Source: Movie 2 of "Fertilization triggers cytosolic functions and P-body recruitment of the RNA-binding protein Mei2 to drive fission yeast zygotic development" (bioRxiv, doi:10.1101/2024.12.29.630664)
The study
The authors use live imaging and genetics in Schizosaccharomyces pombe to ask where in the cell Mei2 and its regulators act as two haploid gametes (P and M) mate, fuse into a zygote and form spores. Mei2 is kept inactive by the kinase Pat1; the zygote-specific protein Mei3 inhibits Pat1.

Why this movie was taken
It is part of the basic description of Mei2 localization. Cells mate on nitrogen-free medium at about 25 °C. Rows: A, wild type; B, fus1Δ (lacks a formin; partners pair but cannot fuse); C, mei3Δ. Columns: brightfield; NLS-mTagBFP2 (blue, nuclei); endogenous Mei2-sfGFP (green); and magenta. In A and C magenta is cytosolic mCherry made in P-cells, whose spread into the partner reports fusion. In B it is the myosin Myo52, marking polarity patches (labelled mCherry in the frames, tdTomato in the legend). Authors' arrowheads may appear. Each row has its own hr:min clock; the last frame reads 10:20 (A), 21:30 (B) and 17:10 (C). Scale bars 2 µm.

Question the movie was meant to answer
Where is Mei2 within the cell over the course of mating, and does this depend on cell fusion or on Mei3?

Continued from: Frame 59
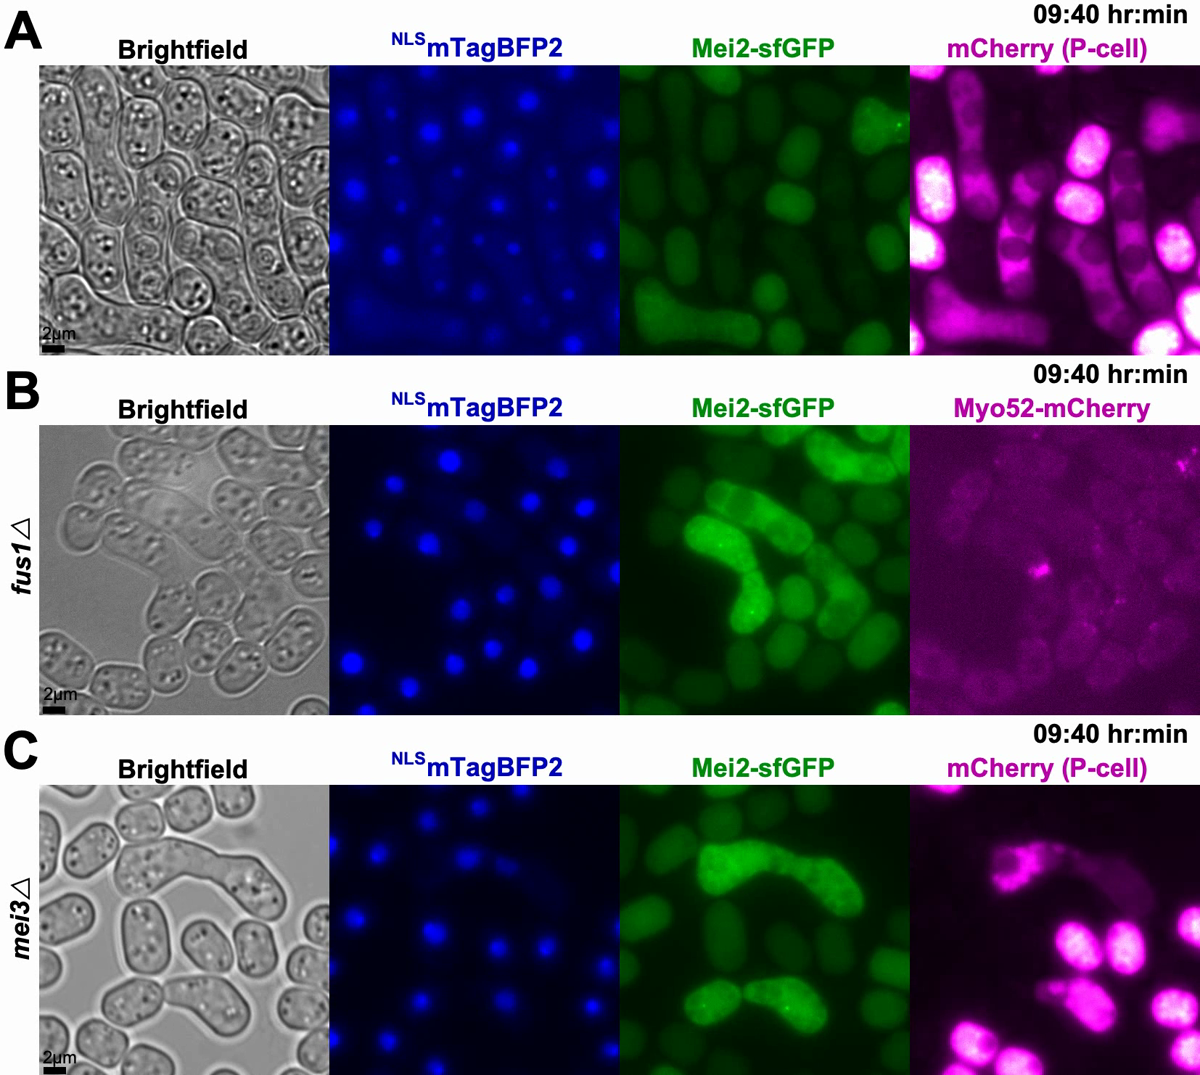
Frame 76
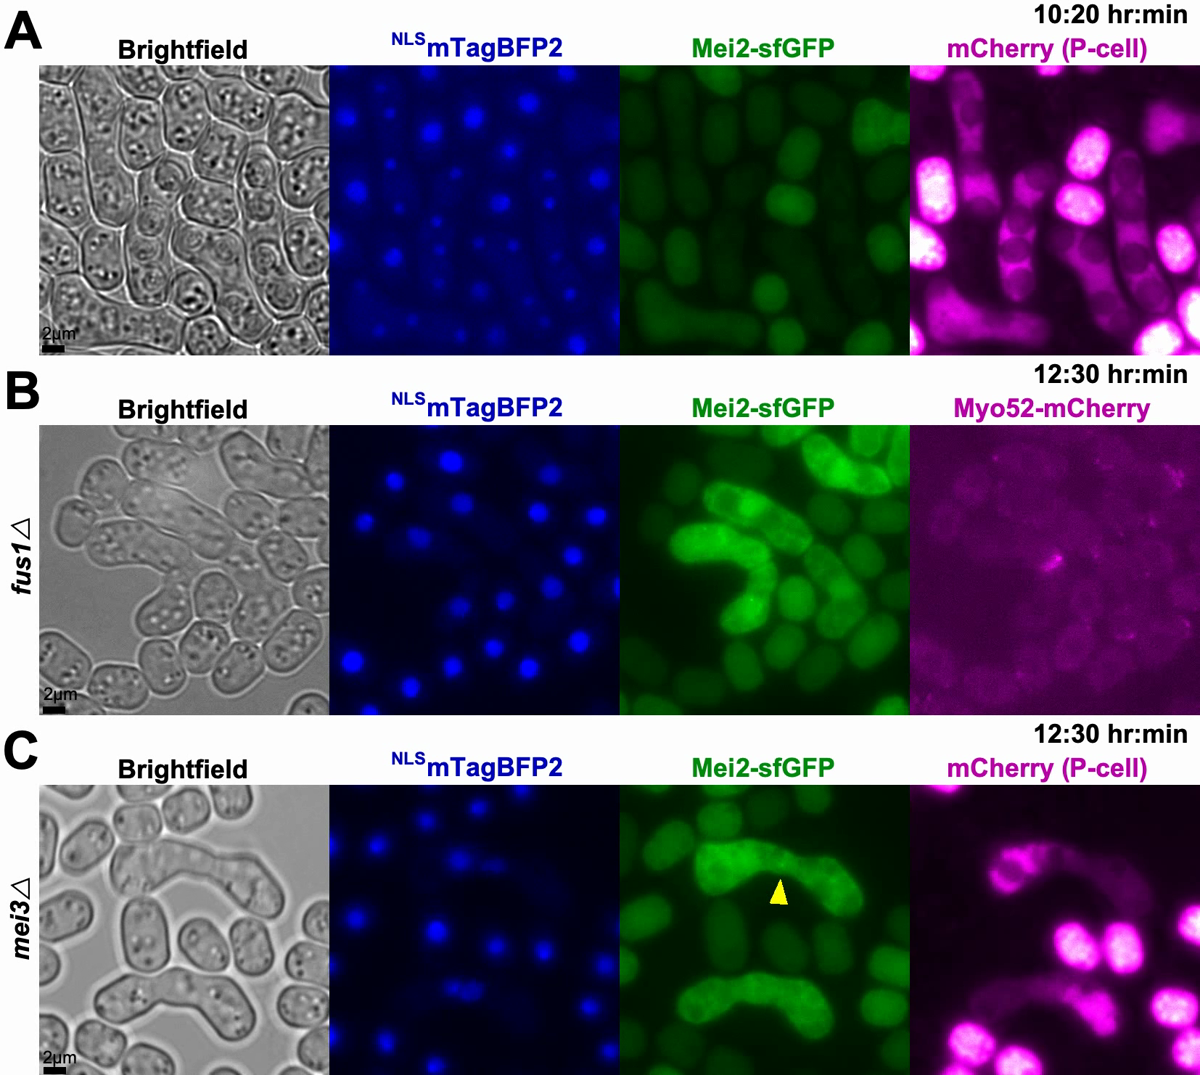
The second mei3Δ pair repeats the first pair's course, so the post-fusion defect is unlikely to be a quirk of one zygote. mCherry enters its partner at 10:00. Both gametes show a bright Mei2 dot at 10:10, and both dots have vanished by 10:20. The nuclei then move to the neck and touch by about 11:10-11:30, but at 12:30 they still look like a two-lobed body. Mei2 stays bright, mostly diffuse and without a dominant dot. Wild-type zygotes of similar age had one stretched nucleus carrying such a dot. The older mei3Δ zygote gains faint arrowed dots at 12:00 and 12:30, near its two NLS bodies. Without Mei3, Pat1 probably stays active, so Mei2 can assemble a dot in gametes but not hold it once they fuse.

In fus1Δ, the younger partners broaden their contact around a lasting Myo52 focus, with intermittent Mei2 dots over their separate nuclei. Myo52 also comes and goes at the older pair's contact, returning around 11:00-11:30 and again at 12:10.

Wild type ends at 10:20: the fifth zygote's small nuclei are just appearing as its Mei2 falls, the four older ones hold spores, and the edge zygote remains Mei2-rich.

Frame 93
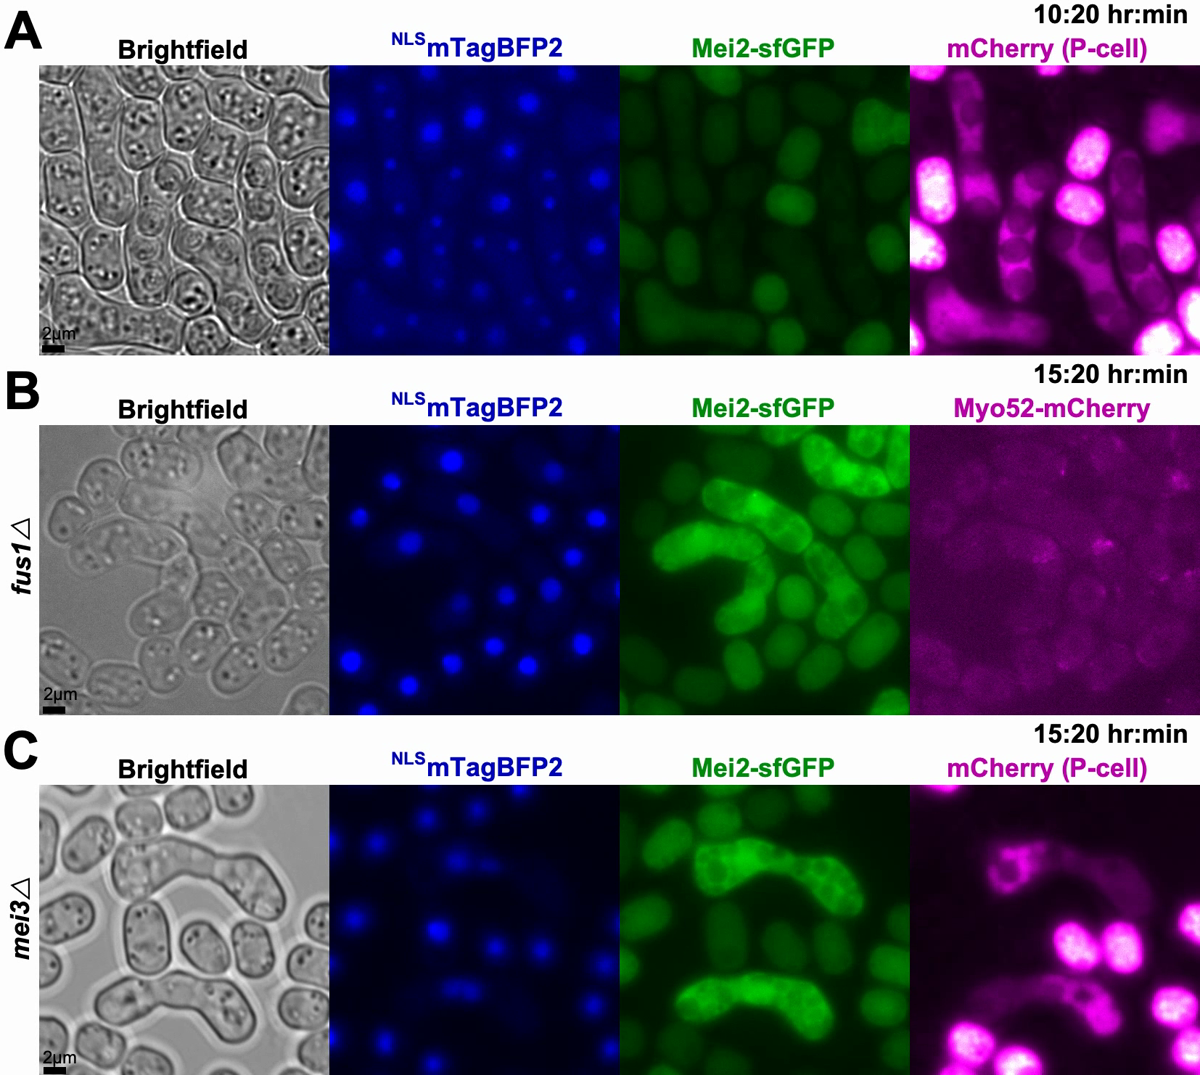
Without Mei3, the fused cells stay arrested: Mei2 persists but is not organised into meiosis. More than five hours after fusing, the younger mei3Δ zygote still has a two-lobed or only partly joined NLS body at its neck, bright Mei2 and no spores. This agrees with earlier work in which mei3Δ zygotes widen their neck but never sporulate (PMC7815208). The older one has just a faint arrowed dot at 14:20, beside its neck NLS body, and it is gone by 15:20. Round spaces excluding both Mei2 and mCherry now spread through both zygotes; they lie away from the NLS bodies, so they are probably enlarging vacuoles rather than nuclei or spores. In the younger zygote Mei2 is now brightest over the NLS body, which may be nuclear enrichment or cytoplasm crowded there by the vacuoles.

In fus1Δ, secretion shifts between contacts without any fusion. Small Mei2 dots appear over both nuclei of the younger pair at about 13:00-13:30 but do not last, and the Myo52 focus at their contact weakens from about 13:20 to scattered patches. Meanwhile Myo52 returns strongly at the older pair's contact from about 13:50. Mei2 stays high in both pairs. Wild type remains on its final frame.

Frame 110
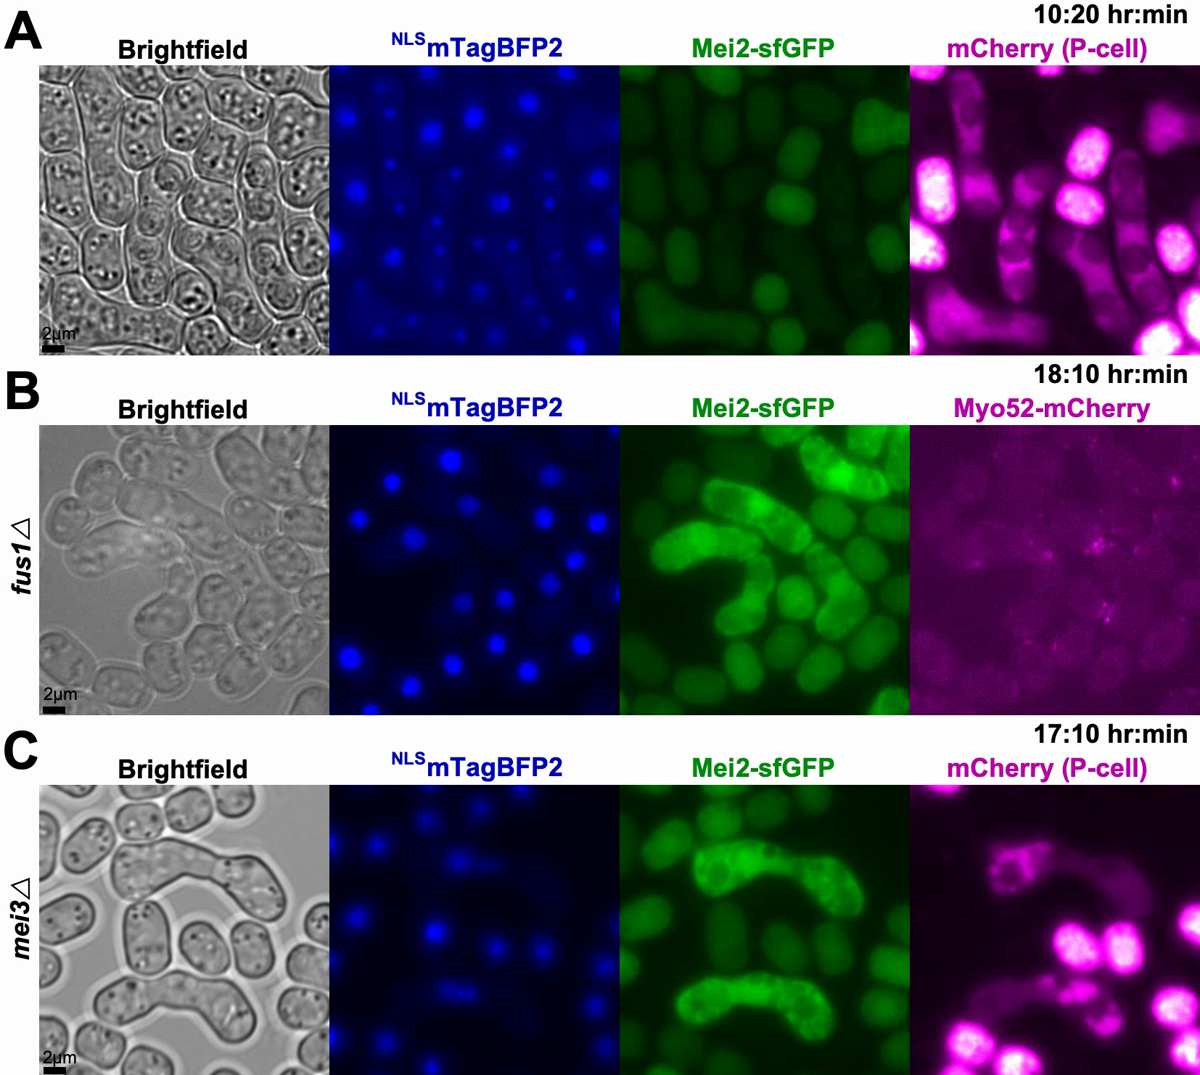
The fus1Δ partners are locked in a mating state: they remain polarised with high Mei2 but never fuse. Myo52 is strongest at the older pair's contact around 15:30-16:10, weakens briefly near 16:50 and comes back by 18:10, while the younger pair's contact carries only weak patches until it refocuses at about 17:30. From about 17:00 another Myo52 cluster sits where the flank of the older pair's lower partner meets a small neighbour. The cell, or that neighbour, may be probing for a new mate, as unstable polarity patches do in other fission yeast work. Mei2 stays mostly diffuse around enlarged spaces with no lasting dominant dot, while nuclei remain compact and separate.

The mei3Δ row ends at 17:10 with both zygotes still unsporulated. Mei2 remains bright, and is brightest over the NLS bodies; the younger zygote keeps an elongated, faintly two-lobed NLS signal at its neck. Spreading, probably vacuolar, spaces break its P-half mCherry into clumps. Unlike wild type, neither zygote clears Mei2, consistent with clearance requiring meiotic progression. Wild type stays on its final frame.

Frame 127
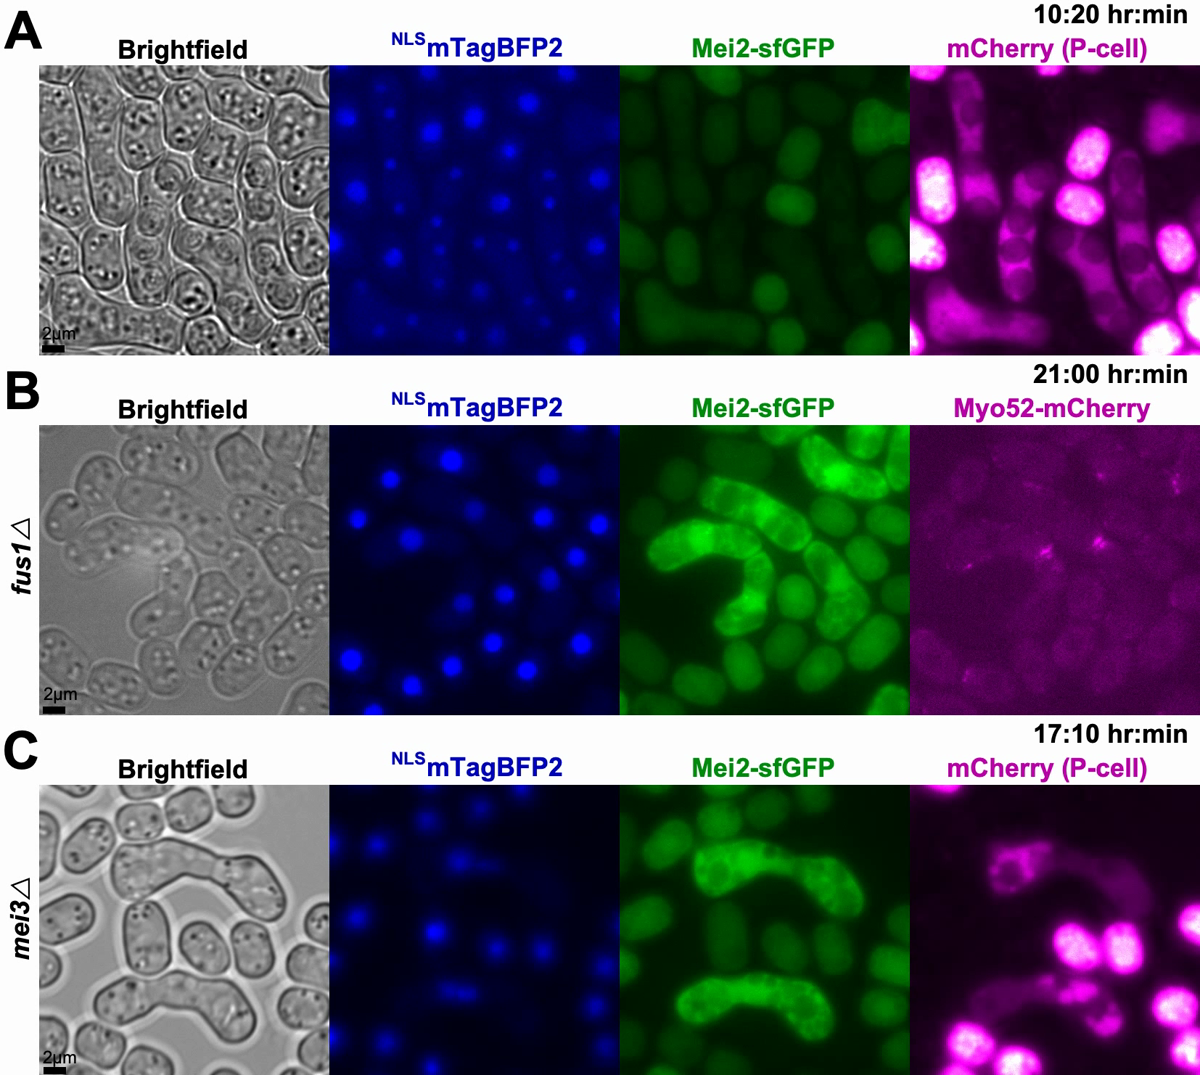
The fus1Δ gametes return secretion to their existing partners rather than switching mates. The extra Myo52 cluster on one cell's flank fades by about 19:10, consistent with brief probing that did not stabilise. Myo52 then tightens into a compact focus at each of two pair contacts, clear by 20:30 and still present at 21:00. Both pairs thus seem to keep delivering material to the contact, but the partners' nuclei stay compact and separate, as expected if Fus1-built actin is needed to breach the wall.

Mei2 stays high, with no lasting dominant dot; a brief one appears over a nucleus of the older pair at 20:30. Mei2-free spaces become more obvious, and the brighter Mei2 zones between them overlap the NLS nuclei. This may be nuclear enrichment, or simply cytoplasm crowded around the nucleus by vacuoles. The heavily vacuolated cells are still able to focus Myo52, so they are alive and polarised. Wild type and mei3Δ remain on their final frames.

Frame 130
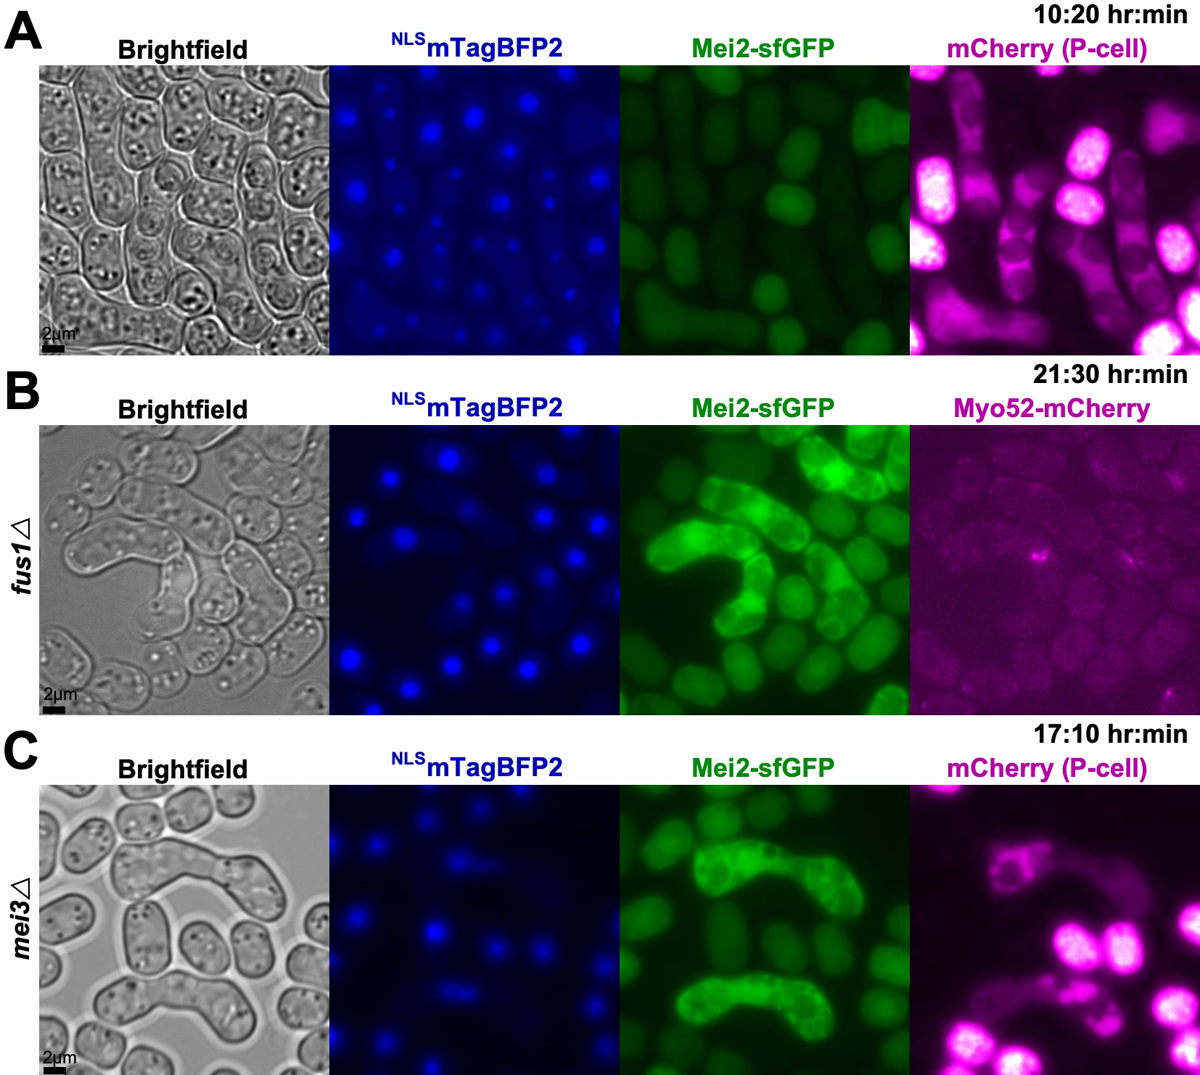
The fus1Δ gametes end the movie still committed to mating but unfused after 21.5 h. The younger pair keeps a compact Myo52 focus at its contact through 21:30, so secretion remains aimed at the partner. At the older contact Myo52 weakens by 21:10, then returns as a fainter patch displaced onto the lower partner's side, although focus drift may contribute. The Mei2-rich partners keep separate nuclei and form no lasting dominant Mei2 dot. The sharper edges of their Mei2-free spaces could also reflect the focus change, so they do not show new vacuole growth.

Wild type and mei3Δ remain on their final frames. Together, the rows show that Mei2 dots can form in paired gametes without fusion or Mei3, probably under pheromone signalling. In mei3Δ the dots vanished within about ten to twenty minutes of fusion, while in wild type they survived it. A lasting dominant dot, sporulation and Mei2 clearance appeared only in fused wild-type zygotes, consistent with Mei3 relieving Pat1 inhibition after fusion.

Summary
Starved P and M gametes use pheromones to pair, polarise and fuse. From other work, Mei3 made in the zygote then inhibits Pat1 and frees Mei2 to drive meiosis. At 00:00 Mei2 was diffuse and varied between cells. Wild-type partners formed Mei2 dots by 00:40-01:00, before mCherry transfer at 01:10-01:40. Nuclei fused by 01:50-02:20, and Mei2 brightened with many cytoplasmic puncta that later dimmed. By 03:20 each early zygote held one dominant dot in a stretched, shifting nucleus, probably in horsetail movement. Dots were lost by 04:10-04:40, just before the first meiotic division (04:40-05:30). Mei2 fell as four small nuclei formed (05:30-06:30), and spores were visible by 09:40.

fus1Δ partners focused Myo52 at their contact, raised Mei2 and formed intermittent nuclear dots by 03:20, yet stayed unfused to 21:30. Myo52 waxed and waned at two pair contacts. mei3Δ pairs formed dots before fusing at 05:20 and 10:00, then lost them by 05:30 and 10:20. Both zygotes kept bright, mostly diffuse Mei2 and had made no spores by 17:10.

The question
Largely answered. Mei2 goes from diffuse, to nuclear dots in paired gametes, to added cytoplasmic puncta around fusion, to one nuclear dot, to clearance. Dot assembly needs neither fusion (fus1Δ, 03:00-05:50) nor Mei3 (mei3Δ, 04:40-05:20 and 09:10-10:10). A lasting dominant dot and Mei2 clearance appeared only in wild-type zygotes, so these probably need Mei3 action after fusion. Only two mei3Δ zygotes and two main fus1Δ pairs were followed. Dots are assigned to nuclei only by overlap with NLS signal. Late in mei3Δ, Mei2 is about 1.3 times brighter over the NLS bodies than elsewhere in the cell, but enlarging vacuoles could cause this. The movie does not report Pat1 activity.

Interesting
1. In both mei3Δ zygotes the gamete dots vanish within about 10-20 minutes of mCherry crossing, although unfused fus1Δ partners keep making dots for hours and wild-type dots survive fusion. Fusion may itself disperse the dot unless Mei3 protects it. Fairly sure of the pattern (two zygotes), unsure of the cause. Test with faster imaging of meiRNA and Mei2 at fusion, and with Pat1 inhibited in mei3Δ.

2. mei3Δ zygotes here keep two apposed or two-lobed NLS bodies for hours, while wild-type nuclei merge within about 40 minutes. Mei3 is probably not strictly needed for nuclear fusion, because the paper's Movie 3 shows mei3Δ nuclei joining into one NLS body. Low confidence that this is a mei3Δ effect. Test with nuclear-envelope markers in many zygotes.

3. P-cell mCherry stays uneven in mei3Δ zygotes (about 0.3-0.6 of the P-half level in the M half for hours), but nearly evens out in wild type within about two to three hours. The neck may restrict exchange, or mCherry may be trapped among or inside vacuoles. Fairly sure of the unevenness, unsure why. Test by photobleaching one half and by staining vacuoles.

4. The NLS haze before the small nuclei appear matches the known mixing of nuclear and cytoplasmic proteins in anaphase II (PMC4735346), and Mei2 roughly halves within half an hour of it. Mei2 clearance may be tied to meiosis II exit. Moderately sure of the timing. Test by blocking meiosis II or the proteasome.

